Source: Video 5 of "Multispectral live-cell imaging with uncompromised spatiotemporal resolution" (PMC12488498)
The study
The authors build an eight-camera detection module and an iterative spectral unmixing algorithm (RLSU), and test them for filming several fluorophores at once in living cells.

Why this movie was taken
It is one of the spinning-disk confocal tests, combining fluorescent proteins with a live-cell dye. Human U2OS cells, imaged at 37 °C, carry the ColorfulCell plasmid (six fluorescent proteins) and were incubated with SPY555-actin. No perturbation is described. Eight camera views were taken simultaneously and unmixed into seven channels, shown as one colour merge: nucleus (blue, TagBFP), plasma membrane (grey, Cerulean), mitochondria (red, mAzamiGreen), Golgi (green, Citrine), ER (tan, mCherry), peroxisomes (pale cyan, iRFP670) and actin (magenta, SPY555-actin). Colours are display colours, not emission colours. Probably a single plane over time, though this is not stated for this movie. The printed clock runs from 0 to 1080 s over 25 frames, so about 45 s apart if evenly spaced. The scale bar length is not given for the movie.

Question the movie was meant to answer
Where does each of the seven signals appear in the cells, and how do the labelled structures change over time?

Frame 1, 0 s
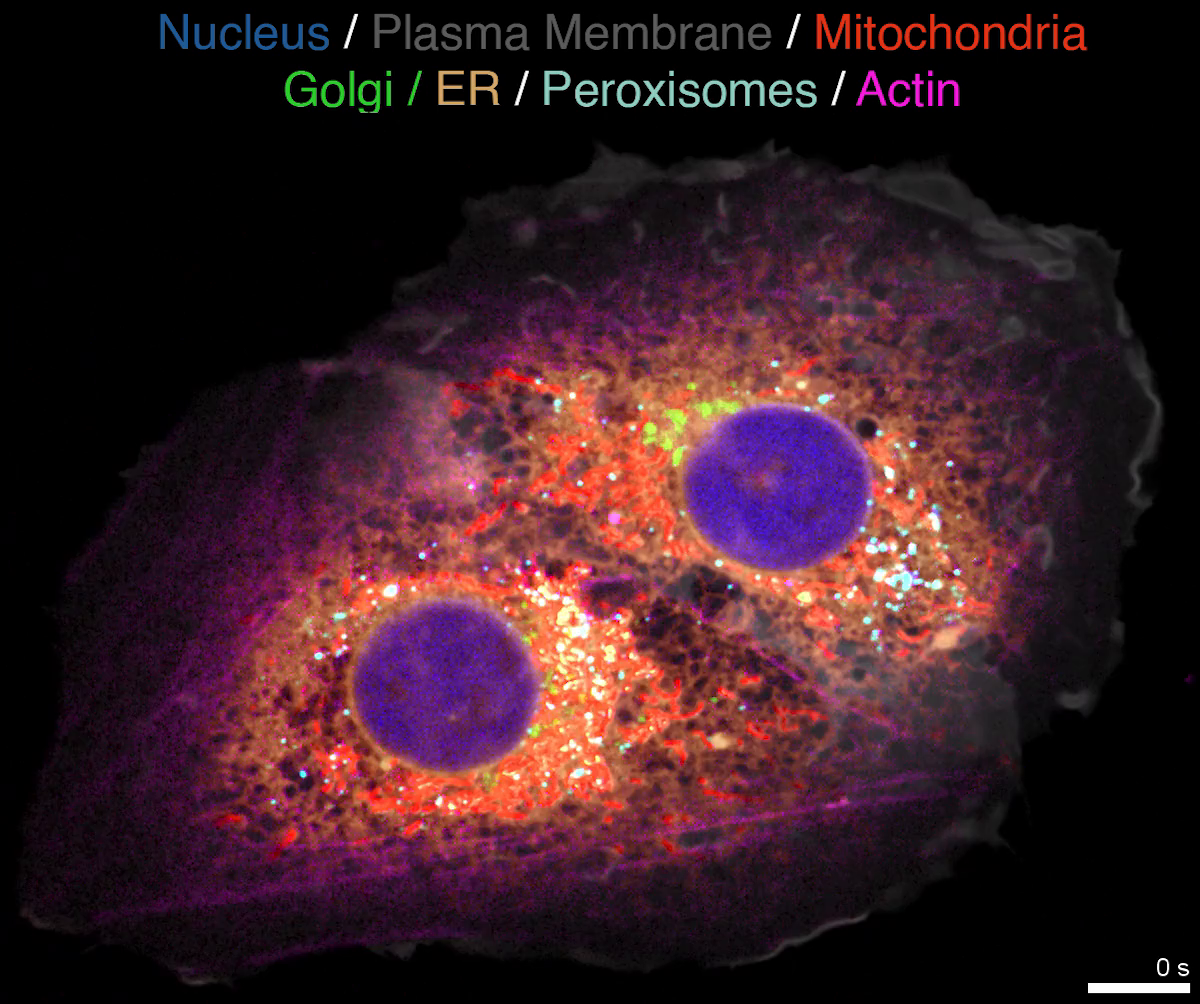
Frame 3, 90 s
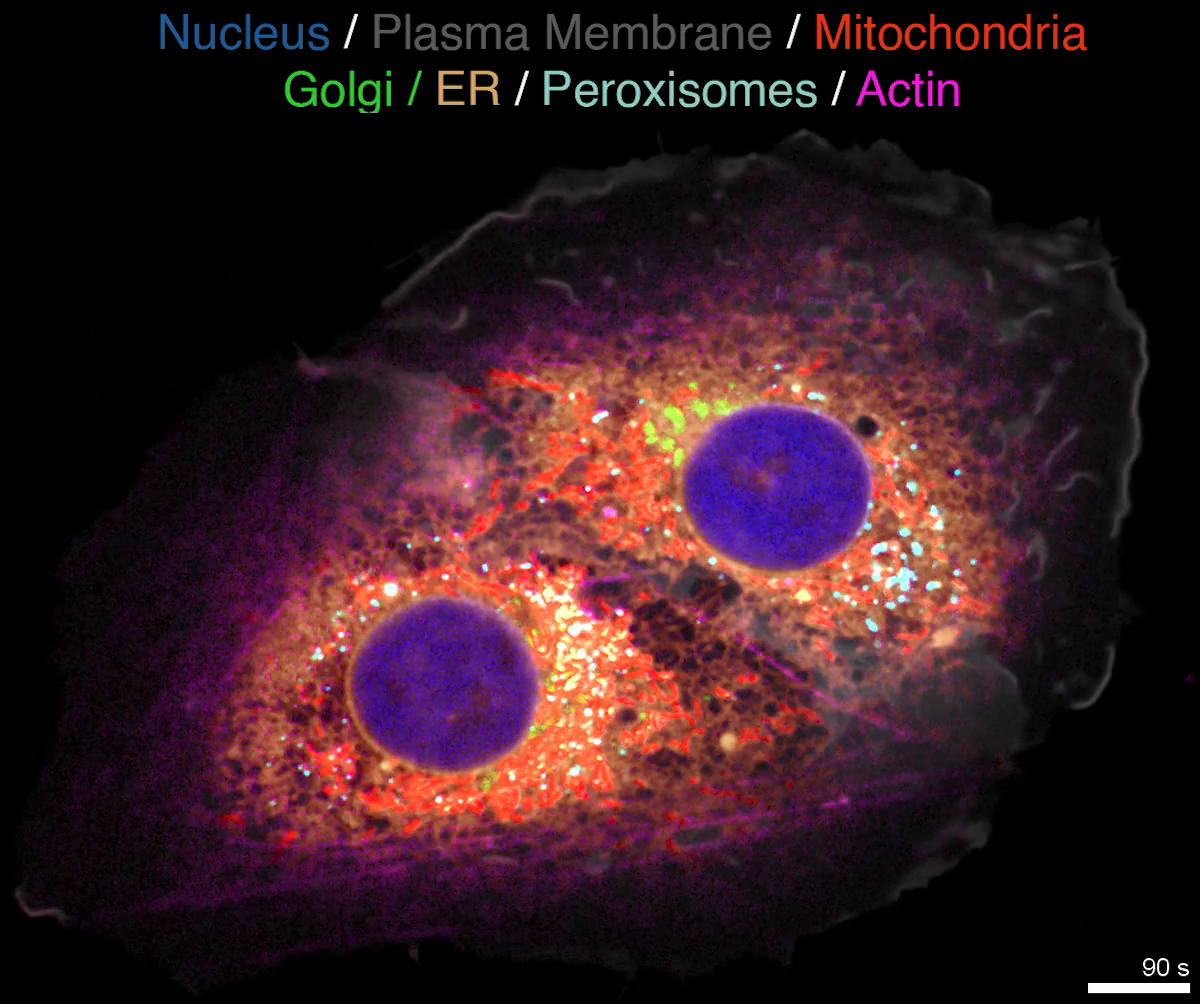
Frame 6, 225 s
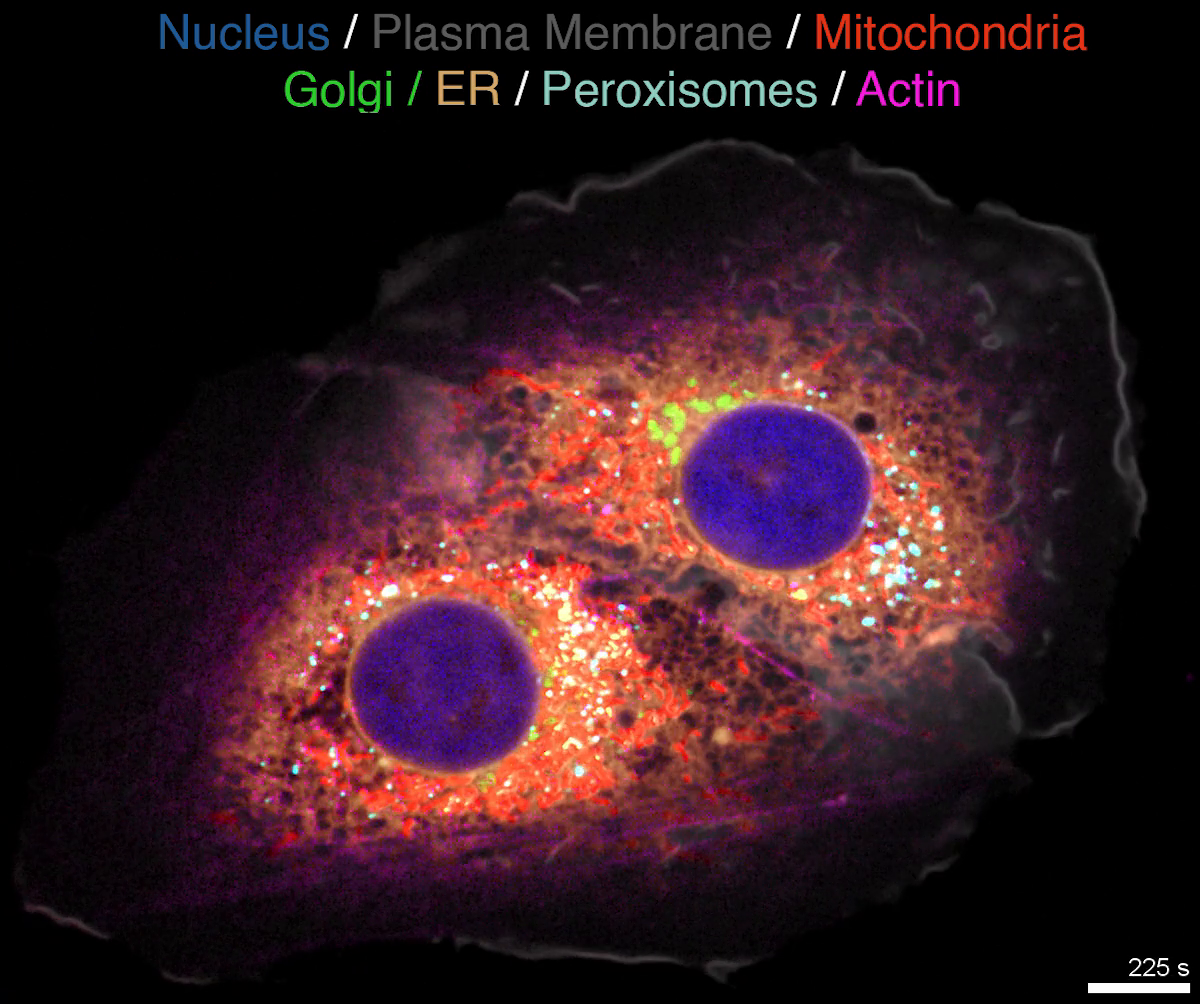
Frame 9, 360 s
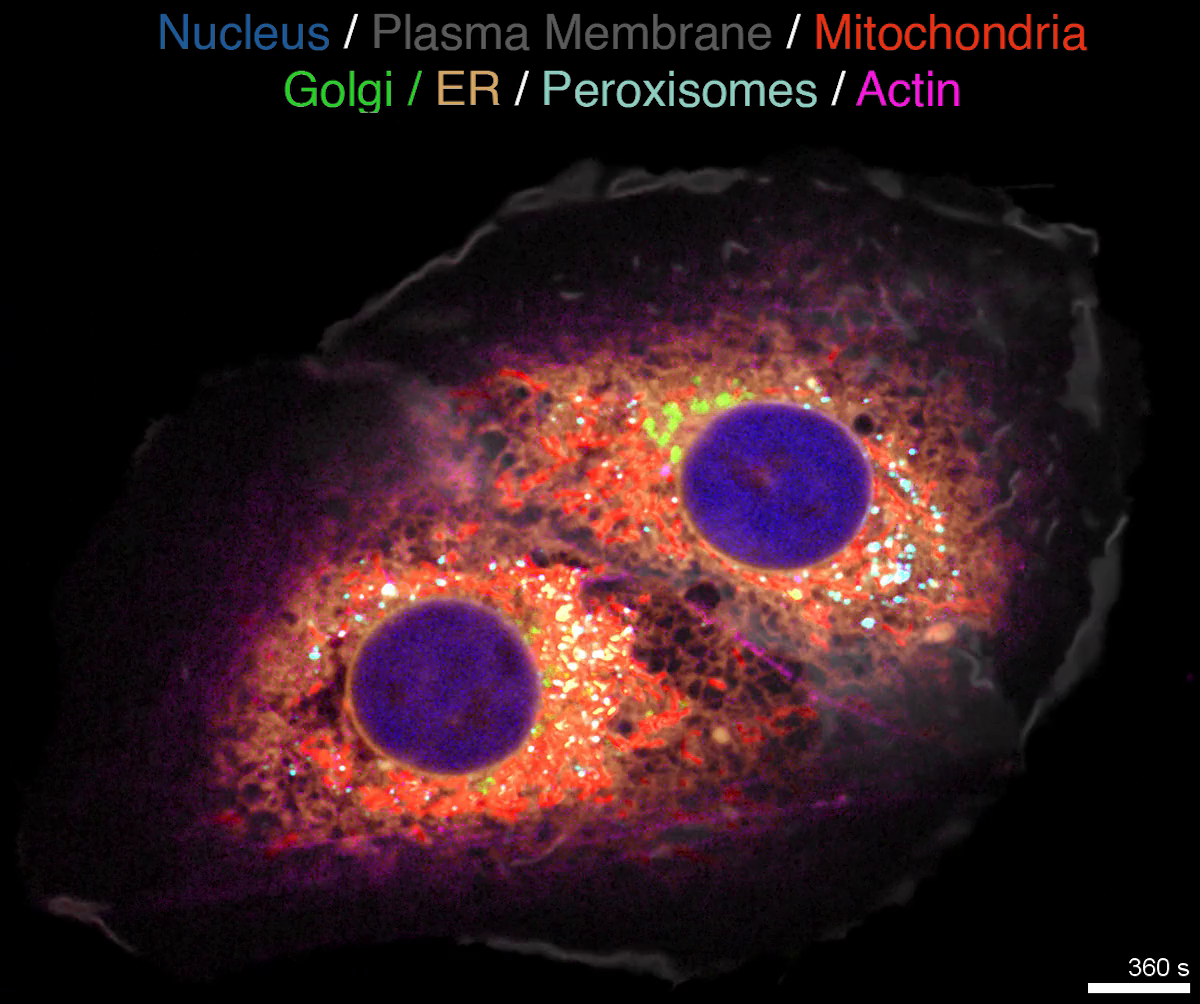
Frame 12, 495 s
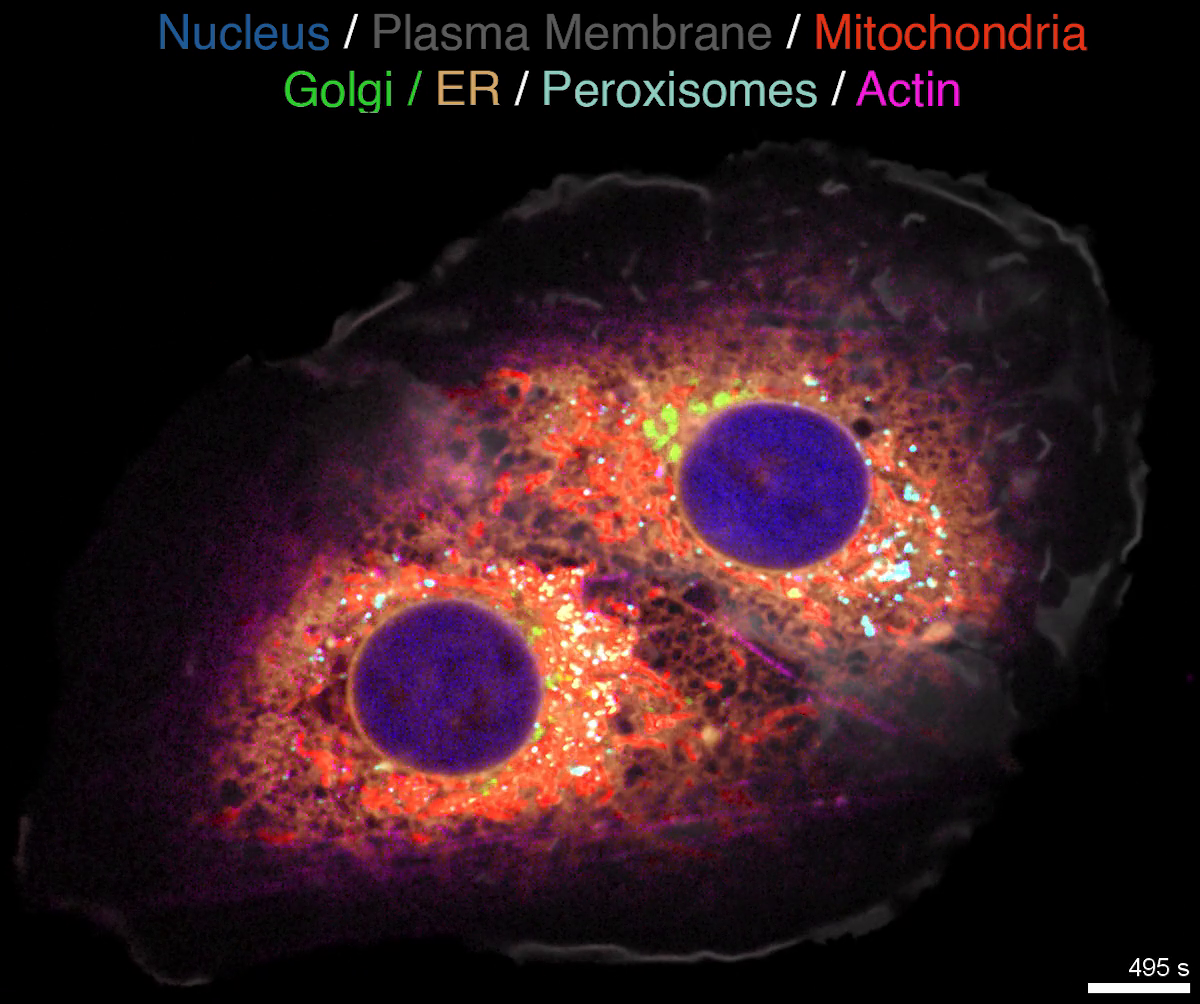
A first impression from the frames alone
The most active edge shows little actin-dye signal. Frames: the outer cell's folds and rims are outlined by the plasma-membrane marker, with almost no visible SPY555-actin. The dye is much stronger over the second cell's broad, quieter periphery, at the seam bundle and along stress fibres. Knowledge: ruffles are normally rich in actin that turns over quickly. Probes that prefer stable filaments can under-report it. Inference: the dye mostly reports long-lived actin here, or the unmixing and display scaling hide dim edge signal. The actin-driven protrusion assumed throughout the notes is therefore not shown by this movie's own actin channel. Less stable cortical actin in the more mobile cell is a further, weaker possibility.

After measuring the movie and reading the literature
The actin dye misses the moving cell edges
In the more mobile of two living human cells, the membrane marker lights up the folded edge in every frame while the actin dye does not brighten there, which fits a known blind spot of related dyes, although the cause was not tested in this movie.

The tests that would settle the cause, a second actin label or the unmixed actin channel itself, are not available. What follows establishes an observation and ranks causes.

Ruffles are normally rich in actin (established knowledge). In this movie the outer cell's rims are 2.39 times brighter than the nearby lamella in membrane signal, yet the magenta actin proxy exceeds the inside in 0 of 25 frames. Allowing for a red or tan contribution from other channels, it exceeds the inside in 2 or 9 of 25 frames, never by more than 1.5 times. So the absence of a strong peak is firm, while the small dip is not. The same proxy clearly shows a cable lying on the second cell's edge and most of the seam bundle.

The neighbour refines the story. Its lower ruffles also lack a peak (3 of 25 frames above inside), so the gap is not unique to the active cell. Its left corners differ: actin rises modestly in 13 of 22 frames, or 20 of 22 with an ER colour model. In the outer cell, 35 of 180 rim segments show some excess. The claim is therefore limited to the outer cell's margin and one ruffling side of the second cell. The outer cell's edge moves more (5.8 against about 4 px per frame), and its margin has about a third of the neighbour's actin signal; with one cell of each kind, no link between the two can be drawn.

The likeliest cause is probe bias. SiR-actin was largely excluded from lamellipodia in fibroblasts (PMC10976963), and SPY650-FastAct misses leading-edge actin (PMC12684325), although the latter paper also finds SiR-actin favouring cell edges. Shared ligand chemistry for SPY555-actin is assumed, not checked.

Unmixing remains a partial rival: membrane folds inside the outer cell also carry less actin colour than their surrounds in 25 of 25 frames. Simulations with guessed spectra, including the paper's published bands, preserved a real peak and lost at most about a quarter of constant dim actin. A subtracted display floor also remains open, since 65-88% of outer-rim pixels sit near zero. Bleaching does not explain a gap present in frame 1.

Fig. 3g prints the same cells without comment in the passages searched. No other movie can replicate it. The result is a real but ordinary caution: this actin channel cannot be used to argue for or against actin-driven protrusion.

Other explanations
1. Unmixing moves dim dye signal into other channels where PM is bright (about 15% as main cause; small contribution likely).
For: interior PM folds have lower B-G than surrounds (8.74 against 10.69, 25/25 frames) and rims are slightly redder.
Against: simulated RLSU, 100 iterations, guessed spectra. First run used nominal dichroic edges. It was repeated with band edges read by eye from Fig. 2d, three photon levels and dim actin. A true 2.39x peak came back as about 2.3-2.8x in every case tested, a mismatched dye or Cerulean spectrum included. Constant actin under bright PM lost at most about 25% (2.93 to 2.19, dim actin with too-wide Cerulean). A wrong real spectrum, background or registration was not tested.

2. Display floor or low signal (about 15%).
For: 65-88% of outer-cell rim-band pixels are near zero.
Against: PM gets a dim colour and actin a bright one; a PM-sized actin peak would stand well above the frame-to-frame sd of 0.34 if the scale is linear (inference). A subtracted floor cannot be excluded.

3. Truly sparse actin, or lower dye uptake, in the outer cell (about 5% as cause of the rim gap; plausible for the 3x difference between cells).
Against: the second cell's lower ruffles also lack a peak. One cell of each kind cannot test it.

4. Bleaching. Left-lamella B-G is 12.9, 5.3, 6.9 at frames 1, 13, 25, but the rim gap is present in frame 1. Not the cause.

Causes may combine.

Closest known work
Nearest: PMC10976963 (passages opened). In primary human fibroblasts SiR-actin stained stress fibres and was largely excluded from lamellipodia, where a DARPin probe accumulated. Same: probe misses the moving edge, favours cables. Differs: SiR rather than SPY555 dye, other cells, a second probe as control, no spectral unmixing.

PMC12684325 (passages opened): SPY650-FastAct fails to label leading-edge actin efficiently in CAD cells; SiR-actin prefers stress fibres and shows fewer edge filopodia. Against: it also reports SiR-actin preference for structures around cell edges. SPY555-actin is not mentioned in the passages seen.

PMC4914014 (Belin 2014): could not be opened.

What is left as new: only the SPY555 dye in U2OS beside a membrane marker, seen in one field without a control. No paper on this was found in 3 of the searches.

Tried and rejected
Absence limited to the outer cell: not supported, as the second cell's lower ruffles behave alike, though its left corners do not. Bleaching as cause: gap present in frame 1. Unmixing as a complete explanation: two approximate simulations keep the peak. Protruding against retracting outer edge: no difference, B-G 0.35 and 0.36. A true dip in actin at the rim: not claimed, since it depends on the colour model. SPY555-tubulin movie as dye control: viewed only, judged unusable.

